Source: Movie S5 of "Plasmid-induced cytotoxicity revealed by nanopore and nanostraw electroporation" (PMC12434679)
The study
The authors deliver GFP plasmids into rat insulinoma beta cells (INS-1 832/13) through nanopore or nanostraw membranes with mild electrical pulses, compare substrates, and follow the cells for 48 h.

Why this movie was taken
It is the "mock" control. Cells were electroporated on fully alumina-coated nanostraws with only water as cargo (no plasmid), resuspended, seeded in a 24-well plate (7300 cells/cm2), left 45 min, then filmed in the incubator. Label-free phase holographic microscopy, single tilted 3D view; colour gives height in µm (yellow-orange low, red higher, white highest; scale -1.7 to 28.2). One image every 20 min for 50 h; scale bar 200 µm. Non-attached cells can be moved by the microscope stage motion between images.

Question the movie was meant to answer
How do cells behave on the culture plate (attachment, shape, division, position) over the two days after electroporation without plasmid?

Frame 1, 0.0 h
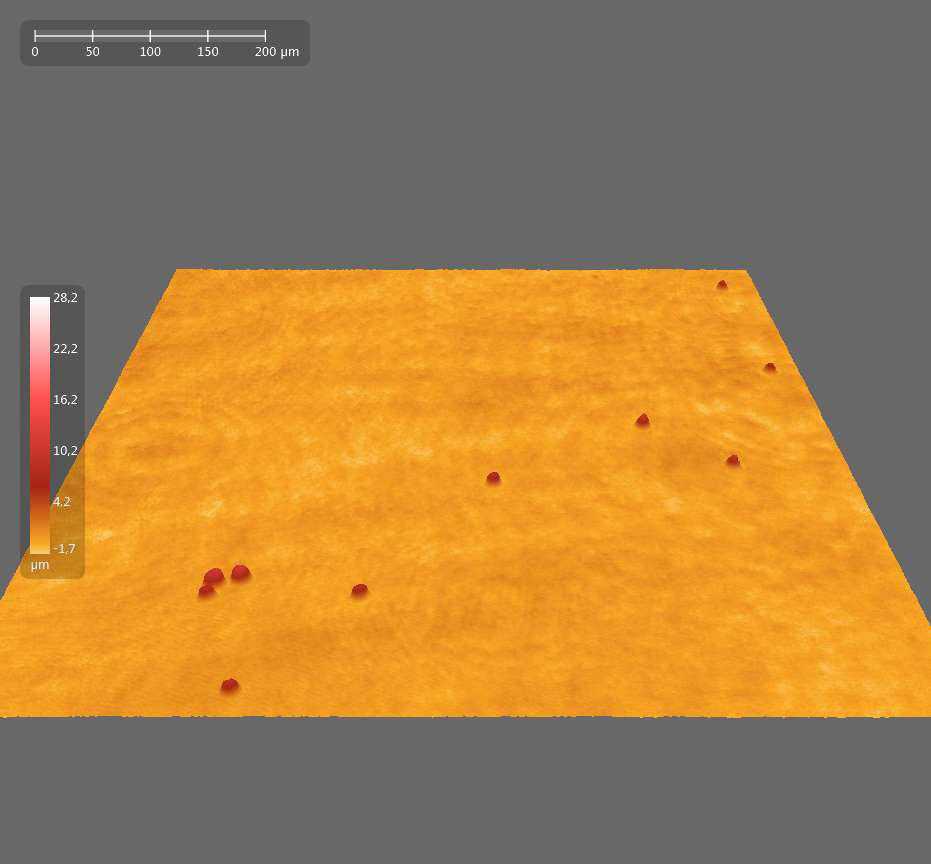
These are INS-1 832/13 cells, a clonal rat insulinoma line that secretes insulin in response to glucose and normally grows attached to its dish, often in clusters. In beta cells generally, integrins bind matrix and serum proteins adsorbed to the plastic, actin then spreads the cell, and cadherins hold neighbours together; attachment in turn supports survival and division. Here the cells were permeabilised by electric pulses through nanostraws with only water as cargo, then detached and resuspended. They must therefore reseal their membranes, restore ion gradients and rebuild adhesions, and the control asks whether they do so without any plasmid load. Contrast comes from optical phase delay, so apparent height also depends on refractive index, and membrane integrity is not measured directly.

About 45 min after seeding, the ten or so cells in view are still compact, rounded domes, mostly about 4–10 µm in apparent height, with no visible lamellae or protrusions. That suggests cortical tension still dominates and spreading has barely begun, although dying cells could also look round. Most sit alone, as expected at this sparse density; three lie close together, perhaps an incompletely dissociated clump or a chance landing. Whether any is firmly anchored cannot be judged from one frame; holding position and flattening later would show it.

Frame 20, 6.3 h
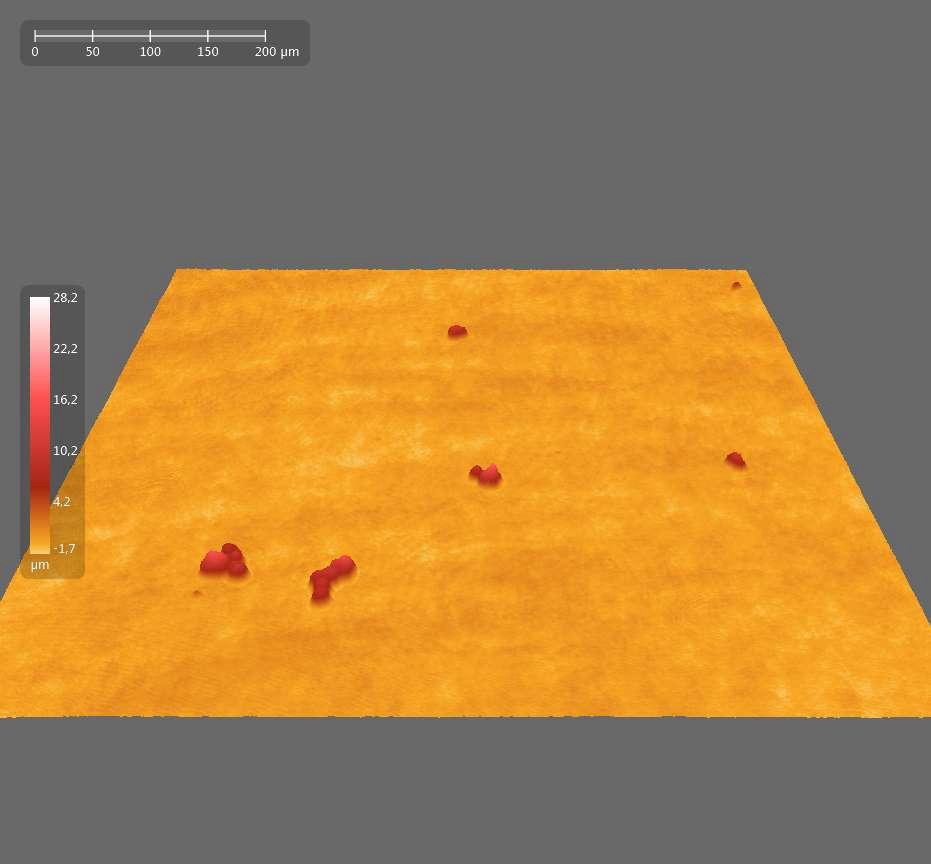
The beta cells are gathering into small, cohesive clusters instead of spreading out singly. The original trio has stayed in place and drawn into a tight group with at least one extra cell. A formerly lone cell beside it has become a second cluster; it had two companions by 0.7 h, and the central single cell had two by 1.3 h. That is too fast for division, so loose cells drifted in and stuck. The far single gains about 60% in phase volume at once at 2.7 h and then looks two-lobed at times, so it probably caught a neighbour too and is now a pair. Other singles vanished, including the one nearest the front, consistent with poor anchorage and displacement by stage motion.

The groups keep their places while changing outline, from chain to clump and back, so they are probably held by substrate adhesions while cells shift against one another. Cadherins and cortical contraction, not measured here, could drive this; E-cadherin and aggregation go together in the related line INS-1E (PMC10403402). Cells remain thick without obvious lamellae, so cohesion still outweighs spreading. The higher peaks, about 10–16 µm, probably reflect piled or rounded cells; mitosis cannot be assigned from them.

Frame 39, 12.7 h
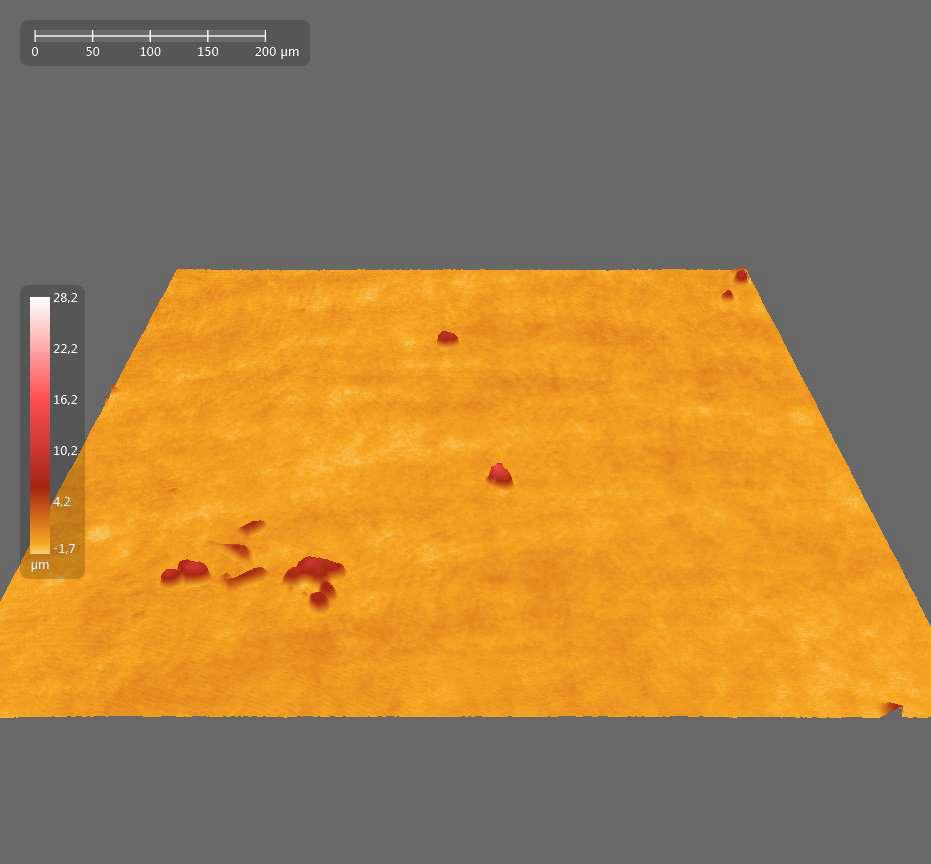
One of the two large clusters has come apart as its cells spread and crawl, so adhesion to the plastic now outweighs cohesion there, reversing the earlier balance. The group opened into a ring-like arrangement within about 2 h, shed a cell by 9–11 h and is now a pair plus three separate, low cells. At least two of these are elongated with tapering ends, the first clear spread shapes in this field. Their gradual, outward separation argues for active migration rather than stage displacement. Probably integrin adhesions have matured enough for actin-driven protrusion to pull cells apart, which implies working motility after the pulses.

The neighbouring cluster loosens less, repeatedly contracting and extending while two small lobes pull away beneath it. The central group instead compacts into a single tall mound, so recovery is uneven. A long-resident single cell shifted and was gone by 12.7 h, through either detachment or migration out of view; another stayed only briefly, as loose cells do. No division can be identified.

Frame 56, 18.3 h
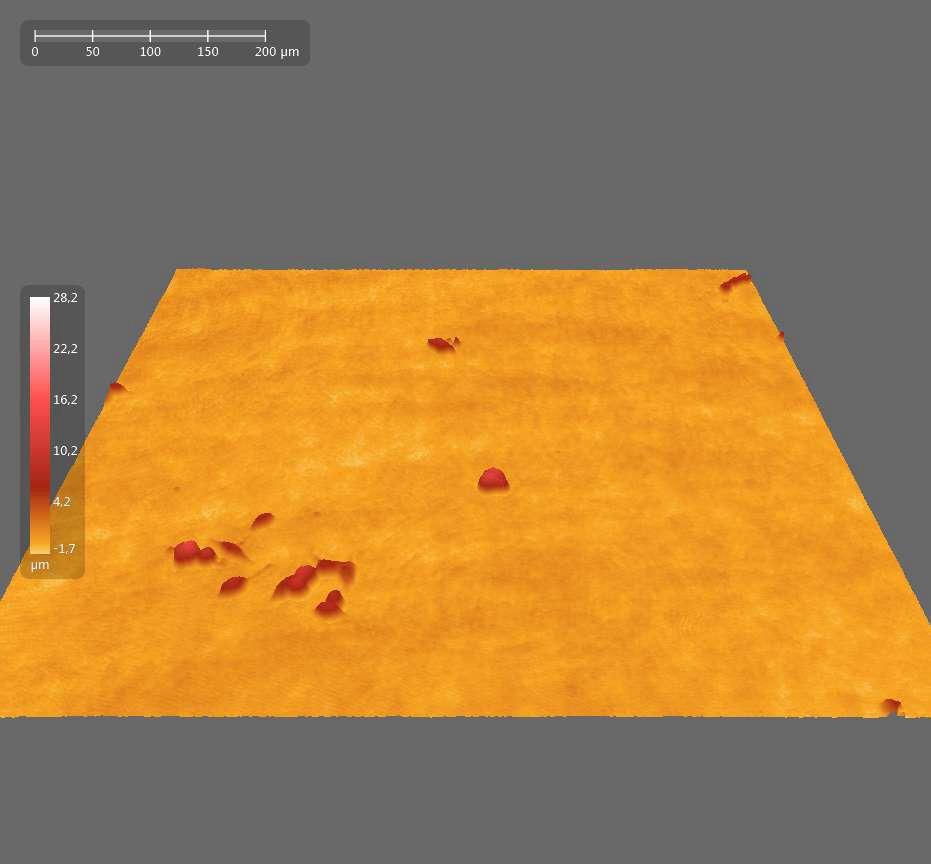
The beta cells are now anchored and remodelling in place: the dispersal of the first cluster has largely stalled, while the second cluster loosens. The two lobes beneath the second cluster separate by 13.7 h but stay together as a compact pair, so contacts to the main group give way while their mutual contact holds. The parent group then stretches, and by 18.3 h it is a thick body joined to a thin, bent arm, probably cells pulling against both substrate and neighbour adhesions.

Around the dispersed cluster, the three low cells keep roughly their places. One shortens from a tailed spindle to a thicker lens by about 15 h, suggesting reversible protrusion and contraction rather than steady spreading. The nearby pair rearranges without parting.

The central mound changes outline but stays tall, so cohesion or rounding still dominates there. A small object appears a short way from the far body at 17.3 h and sits against it from 17.7 h, so a drifting fragment or small cell has probably stuck to it. No division is clear; persistence and shape change favour viable cells but do not prove membrane recovery.

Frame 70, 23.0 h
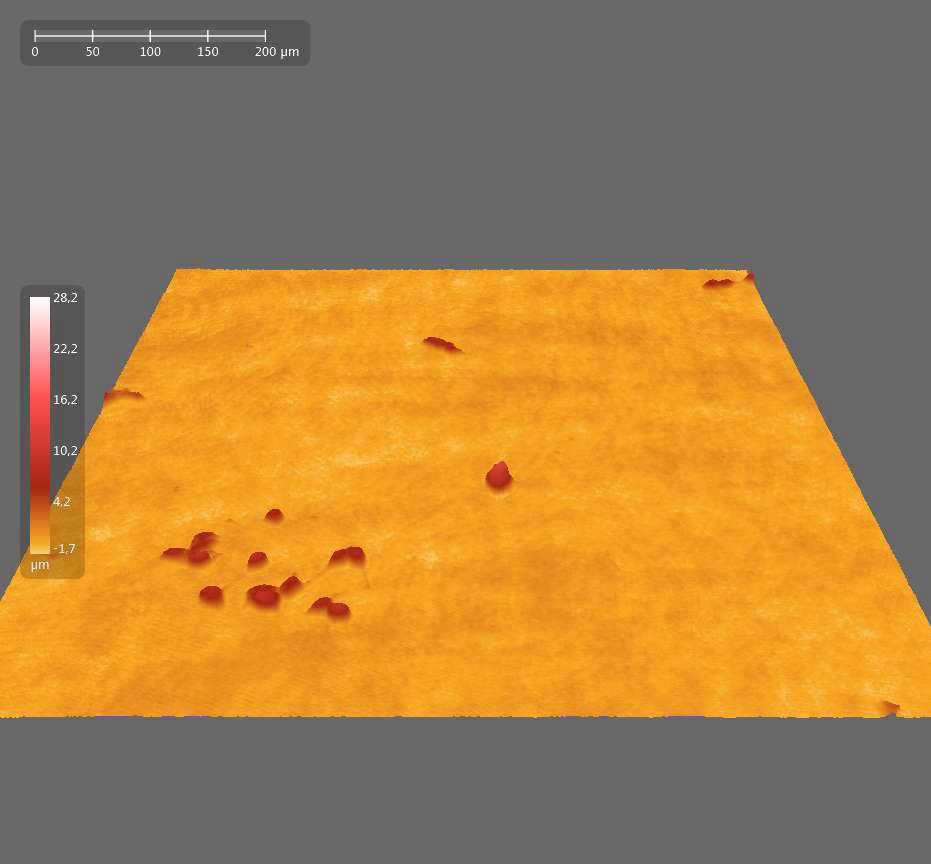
The beta cells are loosening their clusters further, through cycles of reaching, touching and retracting, so the stall noted earlier was only a pause. The second cluster's bent arm reaches the neighbouring compact pair by 19–20 h, but that contact is lost by 20.7 h. Between 21.3 and 22.3 h the arm shortens into a thicker cell and the parent body resolves into two lobes, leaving a fine strand bridging the gap. Probably actomyosin contraction overcomes weak adhesions, leaving the strand as a retraction fibre or stretched contact.

In the first group, the tall dome flattens by 20 h and the group becomes three-lobed. It briefly joins the nearby low cell, which separates by 22.3 h. The extra lobe could mean division after rounding, or unstacking of piled cells; the frames do not settle it.

The far body, probably a pair, takes in the small object beside it by about 20 h and spreads into a long, low shape, while the central mound stays tall. Brief visitors at 19 h show that unattached cells persist.

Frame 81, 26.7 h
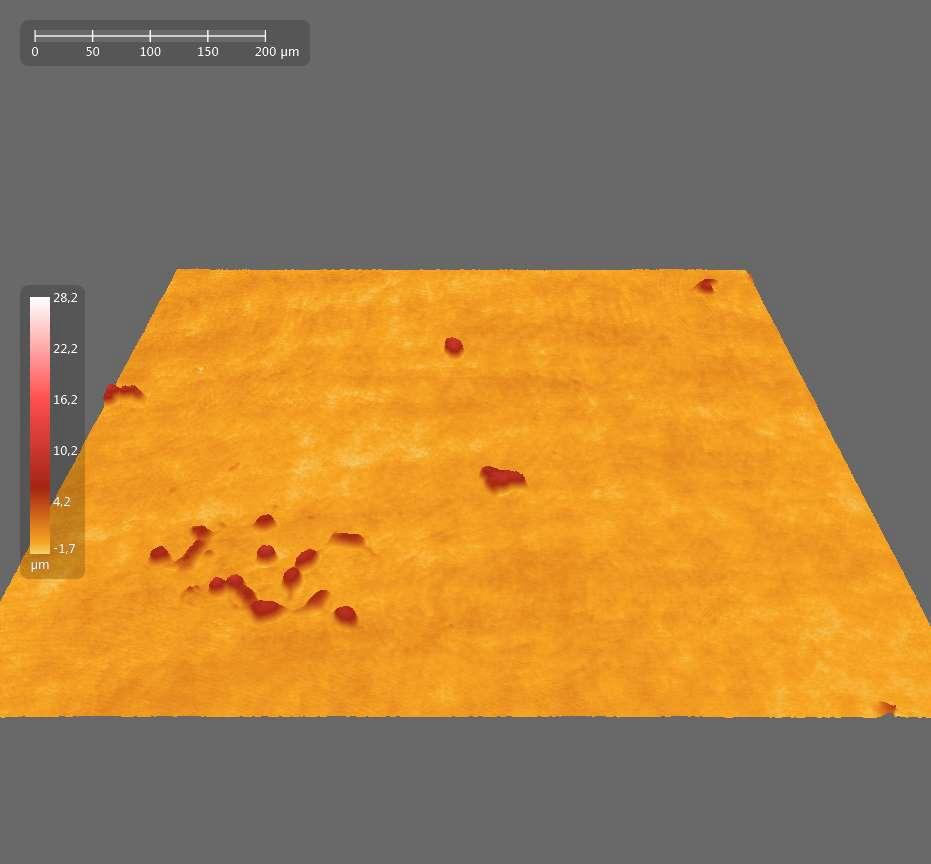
The beta cells are breaking their clusters into a loose network of single cells that stay in brief contact, so active crawling now outweighs cohesion in most of the field. The thicker pair across the fine strand splits: by 23.7 h one cell stretches along that path, and by 24.3 h it has joined the neighbour at the other end. This favours a stretched contact that helped guide or pull the cell, rather than a passive remnant. The new pair then separates, as does the compact pair. The large body nearby lengthens into a chain, reaching another cell by 26.7 h.

The first group briefly domes at 24.7 h, then parts into three low cells. It had three lobes before, so this looks like dispersal, not division. The long-cohesive central mound also collapses into a broad, lobed patch between 24.7 and 25.3 h with little change in phase volume, so stacked cells probably gained substrate contact.

The far spread body, which has held about two cells' worth of phase volume since 2.7 h, retracts into a dome by 25.3 h without gaining volume. This is a change of shape: contraction, loss of adhesion or mitotic rounding of one or both cells could do it.

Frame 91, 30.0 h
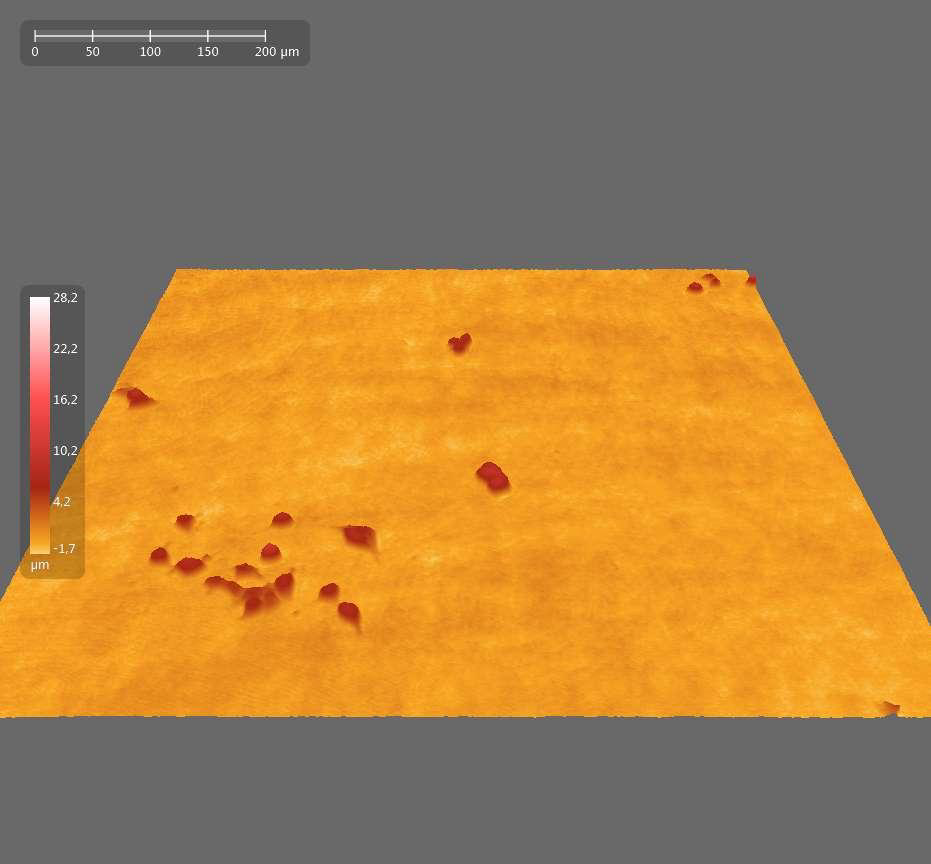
The beta cells keep exchanging partners, and some now regroup, so the earlier view that crawling had overtaken cohesion holds only locally. One cell leaves its neighbour, stretches to the low spread cell by 28.3 h, and the two merge outlines and thicken into a broad, tailed patch. The long chain contracts into domes by 27.7 h, then spreads again, and by 30.0 h forms a thin, branched sheet touching the cell that was left behind. Probably protrusion and actomyosin contraction alternate while contacts re-form. The central group also recompacts after 28.3 h into a taller, two-lobed mound, so its collapse was reversible.

Two bodies may include divisions. The far dome is lobed at 28.3 h, draws together at 29.3 h and shows two or three lobes at 30.0 h; it held about two cells' worth of material, so an added lobe could be a daughter or a protrusion. Near the far corner, a body still compact at 27 h lengthens by 28.3 h, and by 30.0 h one larger cell stands apart from two smaller ones that still touch. Three unequal cells fit the opening of a compact group better than one division, although a division within it is possible.

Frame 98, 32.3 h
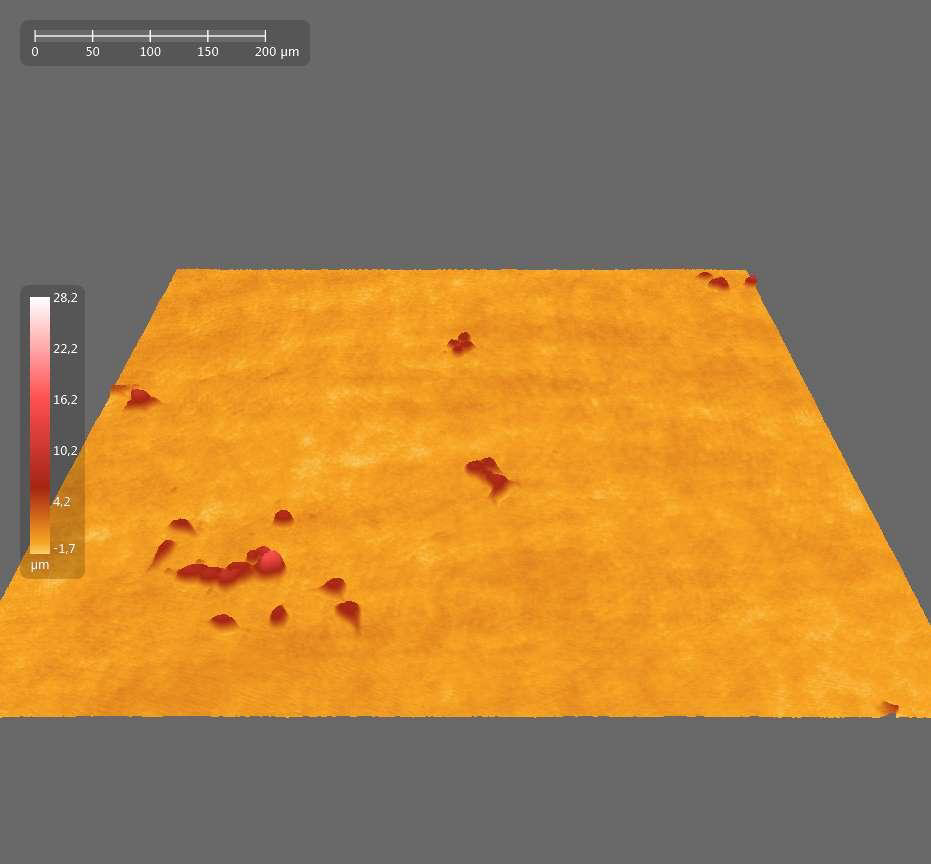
The beta cells are both scattering and re-aggregating, and the largest change probably depends on lost anchorage rather than crawling. The branched sheet splits by 30.7 h, and two cells move out of it and stand alone by 31.3 h. The broad, tailed patch that formed earlier meanwhile rounds into two tall lobes by 31.3 h. By 31.7 h it has left its place and a similar two-lobed body sits against the middle of the large group, tens of µm away. That is very fast for crawling, so the pair probably contracted, released its adhesions and was carried over by fluid or stage motion, still held together and able to stick again. By 32.3 h the groups there form one chain ending in a dome about 12–15 µm high, from rounding or stacking.

The central mound reopens into a lobed, tailed patch. The far body resolves into four rounded lobes by 32.3 h, more than its pair-sized phase volume would suggest, so at least one division inside it is likely; a hidden extra cell or protrusions remain possible.

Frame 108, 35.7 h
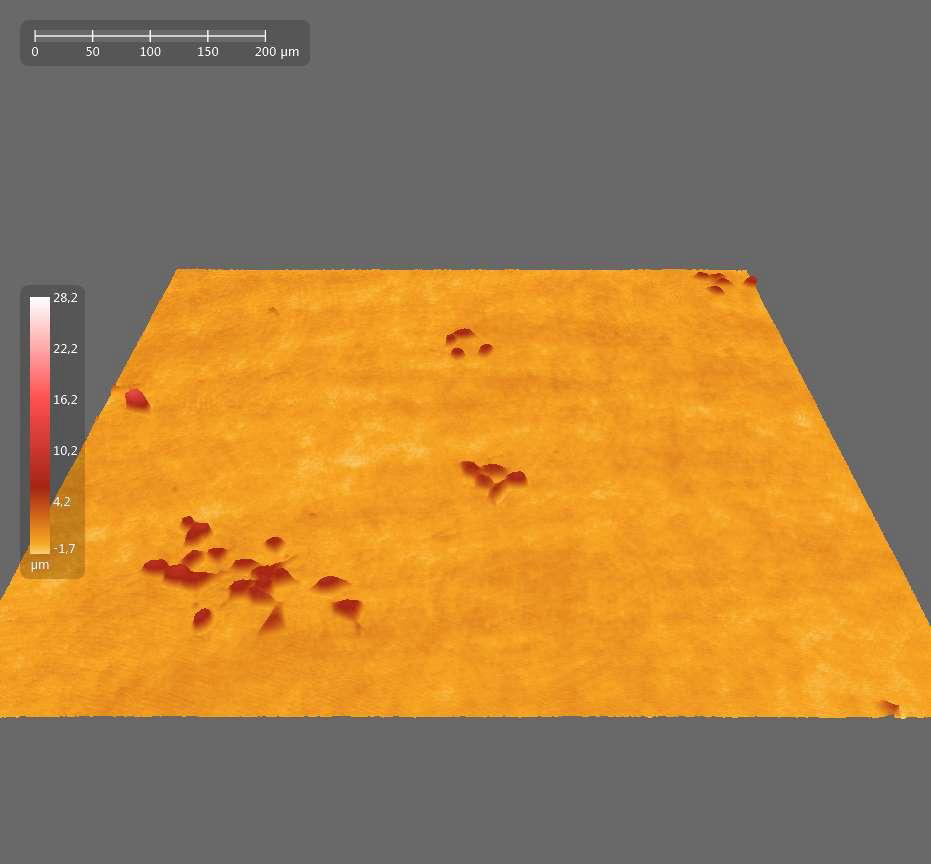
The beta cells are spreading out of their piles again, so substrate adhesion and crawling regain ground over cohesion in all the larger groups. The tall dome at the end of the chain becomes lobed by 33.3 h and sinks by 34 h. By 34.7 h low cells with thin processes fan out there, which favours unstacking over mitotic rounding and suggests the cells carried in have re-anchored. The chain parts into two groups, while neighbouring cells join and leave. The central patch similarly opens into about five lobes in loose contact.

The far body opens by 34–35 h into four cells, two still touching. No newcomer reaches it in this interval, and its phase volume is now about 1.7 times its value at 8–14 h. Growth with division inside a compact pair explains this best, although the small object that stuck at 17.7 h may supply part of it. The far-corner group also shows more bodies, from division, parting or arrival.

The cell at the side edge withdraws its tail and stays tall and rounded from 34.7 h; mitosis, contraction or loss of adhesion all remain possible.

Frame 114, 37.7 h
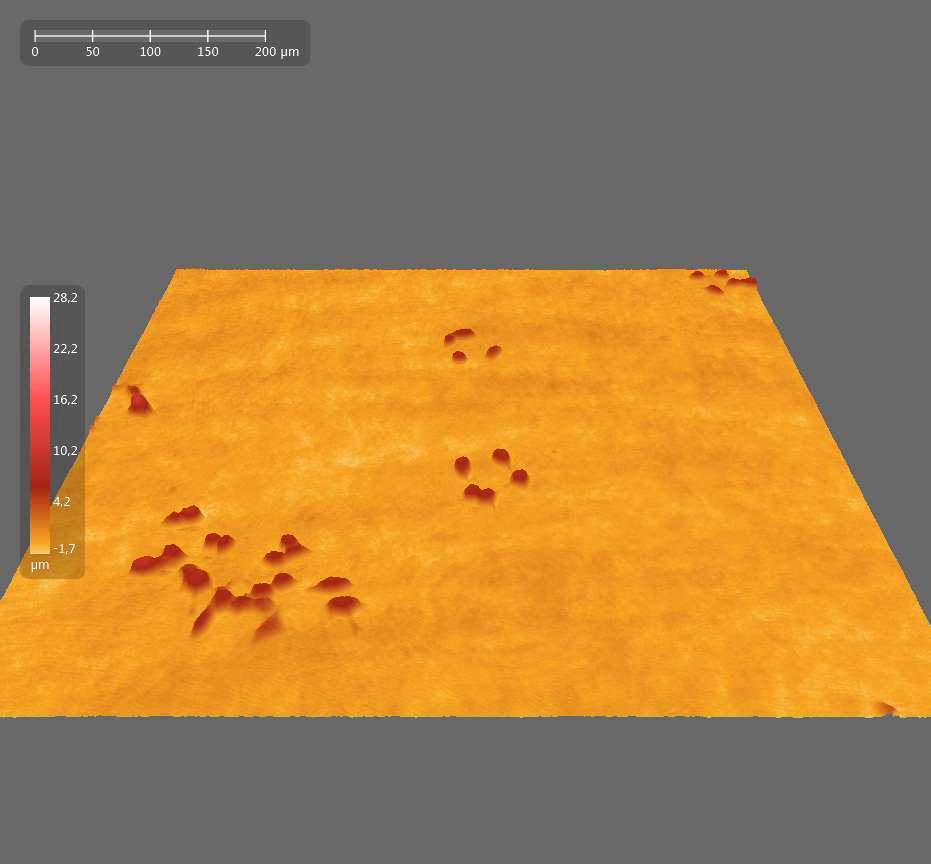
The beta cells are now spacing out as single cells and pairs that hold their ground, so crawling on firm adhesions again outweighs cohesion. The central patch opens in steps: it parts into two pairs and a lone cell by 36.7 h, then one pair separates by 37.7 h, leaving three singles and a pair around an open space. Its five lobes were therefore probably five cells already present, not new daughters.

In the large group, the thick chain and the tangled centre resolve into separate bodies without a jump in position. One cell leaves a lobed trio by 37.0 h and touches a neighbour by 37.3 h, so contacts form as well as break. Short-lived cadherin adhesion and contact-triggered repolarisation could both explain this. The low cells at the group's margin barely move, so motility differs between cells.

The tall edge cell stays rounded until about 37 h, then extends toward the edge. More than 2 h without two clear daughters favours contraction over mitosis, although the extension could be a second cell.

